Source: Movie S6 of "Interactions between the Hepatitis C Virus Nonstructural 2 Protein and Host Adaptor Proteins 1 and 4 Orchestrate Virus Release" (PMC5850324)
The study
The authors use binding assays, gene depletion, viral mutants and live-cell imaging in cultured human liver-derived Huh7.5 cells to ask whether and how host adaptor protein complexes, which sort cargo into transport vesicles, take part in HCV trafficking.

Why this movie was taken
It is one of a set comparing wild-type and mutant virus. Here the virus carries a double mutation (DM, L202A-L217A) that changes one leucine in each of two dileucine motifs in the viral protein NS2. The viral core protein carries a tetracysteine (TC) tag labelled with the biarsenical dye FlAsH (green); the adaptor complex AP-4 is shown by AP-4-mCherry (red). Yellow means overlap of the two signals in the image. Cells were labelled and filmed live by fluorescence microscopy, according to the methods at 72 h after infection. The file is a very small single-panel crop (26 by 23 pixels, 8 frames). Frame interval and scale are not stated with the movie, and no clock or scale bar is visible in the frames supplied.

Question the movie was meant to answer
How are the green core and red AP-4 signals positioned relative to each other, and does either change position over time when the virus carries this NS2 mutation?

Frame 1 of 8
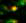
The system is the late route that hepatitis C virus takes through a liver-derived cell. From other work, core packages the viral RNA near lipid droplets and the ER, NS2 helps bring the assembly machinery together, and particles bud into the ER lumen and leave by the secretory pathway, partly through the trans-Golgi network [PMC3252379, PMC4984645]. AP-4 is a cytosolic four-subunit adaptor that gathers cargo into vesicles, mainly at the trans-Golgi network. Dileucine motifs are known ligands of AP-1, AP-2 and AP-3, but a 2019 review found no evidence that AP-4 reads them [PMC6627992], so any NS2 link to AP-4 may not be a classical one. Core inside an enveloped particle cannot touch AP-4 directly, so NS2 is a plausible link, and this mutant tests whether its two motifs are needed for AP-4 to associate or travel with core.

At the start, core and AP-4 coincide in one compact central spot, with a faint AP-4-dominated shoulder on one side. The brightest core patch elsewhere carries little AP-4, while a dim patch beyond the shoulder and a brighter one at the lower edge carry more of it. The mutation therefore does not exclude the two from the same place. At this resolution, overlap could mean a shared carrier, a stationary Golgi or assembly site, or mere neighbours, and FlAsH labels any tagged core, not only virions. Only later frames can show whether the pair moves.

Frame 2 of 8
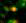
The spot holding both core and AP-4 stays close to where it was, with no clear sign that a carrier has set off. It sits slightly lower, by about half an original pixel, and core patches on both sides also shift down, so the cell or stage probably drifted slightly. Sideways it slips a fraction of a pixel toward the shoulder, while those patches and the lower-edge overlap slip the other way; that mismatch cannot be drift, but it is too small on its own to mean transport.

Core and AP-4 still overlap there, but the balance tips toward AP-4, and the weak shoulder beside the spot now shows some core as well. This could mean that core and AP-4 occupy adjoining membranes that shift slightly against each other, but focus, noise or colour compression could produce the same change in one step, so it is not evidence that core is leaving. The overlap at the lower edge also persists. Staying nearly put would fit a Golgi or assembly site, or a carrier not engaged with a motor, but one interval of unknown length cannot separate these or show an effect of the NS2 mutation.

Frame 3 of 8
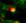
The structure holding core and AP-4 moves again, about 1.3 original pixels downward and toward the shoulder, with both signals going together. This continues the faint slip of the last interval, and it now lies nearly two pixels, almost half its own width, from where it began. Neighbouring core patches stay or shift upward, so drift of the whole cell does not explain this interval. Two steps in the same direction hint at slow directed movement, though a compartment flexing on a tether could still do this, and no long run is visible.

Within the spot, core and AP-4 now look slightly offset: AP-4 dominates the shoulder side, while core is relatively stronger toward the opposite, lower side. They could occupy adjoining subdomains of one Golgi-like compartment or two touching structures, but an offset this small could also come from compression or from the channels being recorded at different moments while the structure moves. The shoulder has lost the core seen in the last frame, so that gain was probably flicker. The lower-edge overlap remains, now more compact and shifted sideways, away from the direction the central structure takes.

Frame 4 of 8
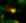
The structure shared by core and AP-4 shifts only a little further, about 0.6 of an original pixel downward. Nearby core patches move down by a similar amount, so this step may be drift. Even so, it now lies about 2.4 pixels, more than half its own width, from its first position, and no step has reversed. A slow carrier or a compartment being pulled gently fits this better than random jiggling about a fixed tether, but there is still no long run.

Core has gained relative to AP-4 within the spot, so the earlier tilt toward AP-4 was not the start of core leaving. The two are more even in strength, but AP-4 still sits toward the shoulder side of core, as in the last frame. An offset in the same direction twice makes adjoining subdomains somewhat more plausible, though channel timing or coarse colour compression could produce it too.

Beside the spot, dim AP-4 with little core reaches farther along the upper shoulder side. This could be neighbouring Golgi membrane carrying AP-4 without detectable core, but it is barely brighter than its surroundings and could be compressed colour spreading from the spot, so it does not show a tubule or vesicle budding. The core patch beyond the shoulder dims, while the lower-edge overlap persists. In this mutant, core and AP-4 can therefore shift position together; whether NS2 limits that movement needs the wild-type comparison.

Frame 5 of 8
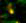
The structure carrying core and AP-4 makes its largest shift so far, and both signals go with it. It moves about 1.7 original pixels, downward and toward the shoulder side, while the overlap at the lower edge barely moves, so whole-cell drift is an unlikely cause. This continues the direction of the earlier steps, bringing it about four pixels, roughly its own width, from where it began. Moving together favours one shared or physically linked membrane over two chance neighbours. Part of the step is a change of shape: the spot has narrowed and lost its core-leaning far edge, but that accounts for only a minor share. A slow or intermittently motor-driven carrier now explains the series more simply than a compartment flexing about a fixed point, though a compartment being dragged or remodelled remains possible.

Above it, an arm now stands out clearly, joined to the spot, with AP-4 about doubled and core about tripled there since the last frame and a core-leaning tip. It could be a tubular membrane extension trailing from the spot or a separate neighbour moving into focus; one frame cannot show whether core is entering a tubule. The NS2 mutation clearly does not freeze the structure completely; whether it hinders longer runs remains open.

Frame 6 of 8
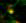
The structure carrying core and AP-4 does not follow up its step at the same pace: it stops moving downward and slips less than half an original pixel farther toward the shoulder side, so its one-way movement slows sharply. Both signals stay together as it changes from elongated to rounder, which fits a carrier pausing or a compartment relaxing after being pulled; a focus change could also round it, since core dims over much of the field.

Core now leans very slightly toward the flank where dim AP-4 dominated before, and AP-4 toward the opposite one. The offset is far smaller than the earlier one, so it says only that AP-4 no longer sits clearly ahead on the shoulder side, as expected if that offset arose from channel timing during movement; fixed subdomains become less likely.

The arm above dims and its connection to the spot thins, but a weak band carrying both core and AP-4 remains near its former tip. That could be a tubule narrowing at its base or membrane leaving focus. At the lower edge, AP-4 appears to dominate part of the former overlap beside a core-rich part, but the switch is so abrupt that colour compression probably made it, so it does not show that association loosening.

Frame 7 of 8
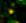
The structure carrying core and AP-4 stays put: it moves only a small fraction of an original pixel and the two signals overlap almost evenly, so the earlier one-way movement has ended in a pause. A carrier without active motor engagement or one that has reached a tether would both look like this. Dim AP-4 is visible again on the shoulder flank, but the centres of core and AP-4 differ by only about a tenth of a pixel, too little to call a subdomain.

Above it, a small, weak patch with both signals, core-leaning, now stands apart across a dark gap. The arm that joined this region to the spot two frames ago had already thinned by the last frame, so the sequence would fit its tip pinching off as a separate carrier. The patch is about as bright as that tip but lies some three pixels to the side, so it could equally be other membrane coming into focus; fission is a possibility, not an observation. At the lower edge, core is again the stronger signal, with AP-4 overlapping it on one side. Core farther out brightens, perhaps through focus.

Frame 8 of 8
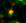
The structure shared by core and AP-4 ends the movie close to where it was one frame ago, about half an original pixel lower, a shift that neighbouring core shares in direction, so the pause holds. AP-4 has gained relative to core within it, and dim AP-4 borders both flanks. AP-4 could be accumulating on this membrane, but the balance has swung this way and back before, and faint colour at the edges may be compression. The small patch above stays in place, about two spot-widths away, and turns from core-leaning to AP-4-leaning; if it did separate from the arm, it has not travelled since, and neighbouring membrane remains as likely. The lower-edge overlap changes little, so the central gain in AP-4 is not a uniform loss of FlAsH signal.

Over eight frames, core and AP-4 in this mutant stay together while moving one way by about their own width, mostly in the first five frames, and then pausing. The NS2 mutation therefore abolishes neither their coincidence nor all joint movement here. Whether it reduces how far or how often such structures travel cannot be judged from one spot at an unknown interval.

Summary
Hepatitis C core packages viral RNA, and NS2 helps assemble particles, which bud into the ER and leave by the secretory pathway. AP-4 works on the cytosolic side, sorting cargo mainly at the trans-Golgi network. Mutating NS2's dileucine motifs tests a possible link between them, although AP-4, unlike AP-1 to AP-3, was not known to read such motifs in a 2019 review [PMC6627992].

No clock is shown, so times are frame numbers. In frame 1, core and AP-4 share one compact structure, while AP-4 is weak or uneven over the surrounding core. The structure shifts downward and toward the shoulder side through frames 1-5, by about four original pixels, roughly its own width, with both signals together. It then moves less than one pixel more through frame 8. A second overlap at the lower edge shifts the opposite way sideways, so uniform drift cannot explain everything. AP-4's share of the spot peaks in frame 3, is lowest in frames 6-7 and partly recovers. The structure could be a slow carrier that pauses or a Golgi-like membrane being pulled within limits.

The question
Partly answered. Core and AP-4 overlap in the central structure in every frame; AP-4 sits slightly toward the shoulder side in frames 3 and 4, and later offsets are negligible. Their joint position changes steadily one way between frames 1 and 5, then barely changes. Some of the downward component may be drift, because a neighbouring core patch also moves down. The mutation abolishes neither overlap nor all joint movement here.

Companion films give a rough comparison. One wild-type structure wanders by about half its width in 74 frames, and another travels over three widths in 23. With NS2 deleted, the filmed structure stays within about a tenth of its width for 48 frames, with core and AP-4 side by side about half a width apart. The double mutant's short movement and close overlap thus resemble wild-type more than the deletion example. Each film shows one chosen structure at an unstated interval, so whether the mutation reduces transport is not answerable here. Overlap also does not prove binding.

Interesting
1. *The shared structure moves, then pauses (frames 1-5, then 6-8).* In other work, core puncta are static, saltatory or directional, move along microtubules, and lose directed movement without NS2 [PMC3252379]. Confidence in net movement is moderate, and in its cause low. Tracking many structures against a fixed reference, with and without nocodazole, would test this.

2. *An arm carrying both signals appears above the structure in frame 5, its link thins in frame 6, and a separate patch stands there in frames 7-8.* This could be a tubule pinching off or neighbouring Golgi membrane. Confidence is low, because the patch lies to one side of the old tip and focus could explain the change. Fast volumetric imaging with a trans-Golgi marker would distinguish them.

3. *AP-4 stays with core while the structure moves.* In HeLa cells, AP-4 seems to leave its vesicles soon after budding [PMC6160451], so a moving AP-4-positive structure might be a coated intermediate or Golgi fragment, or reflect AP-4-mCherry expression. I am unsure which. Endogenous AP-4 staining with Golgi and envelope-protein markers would help.

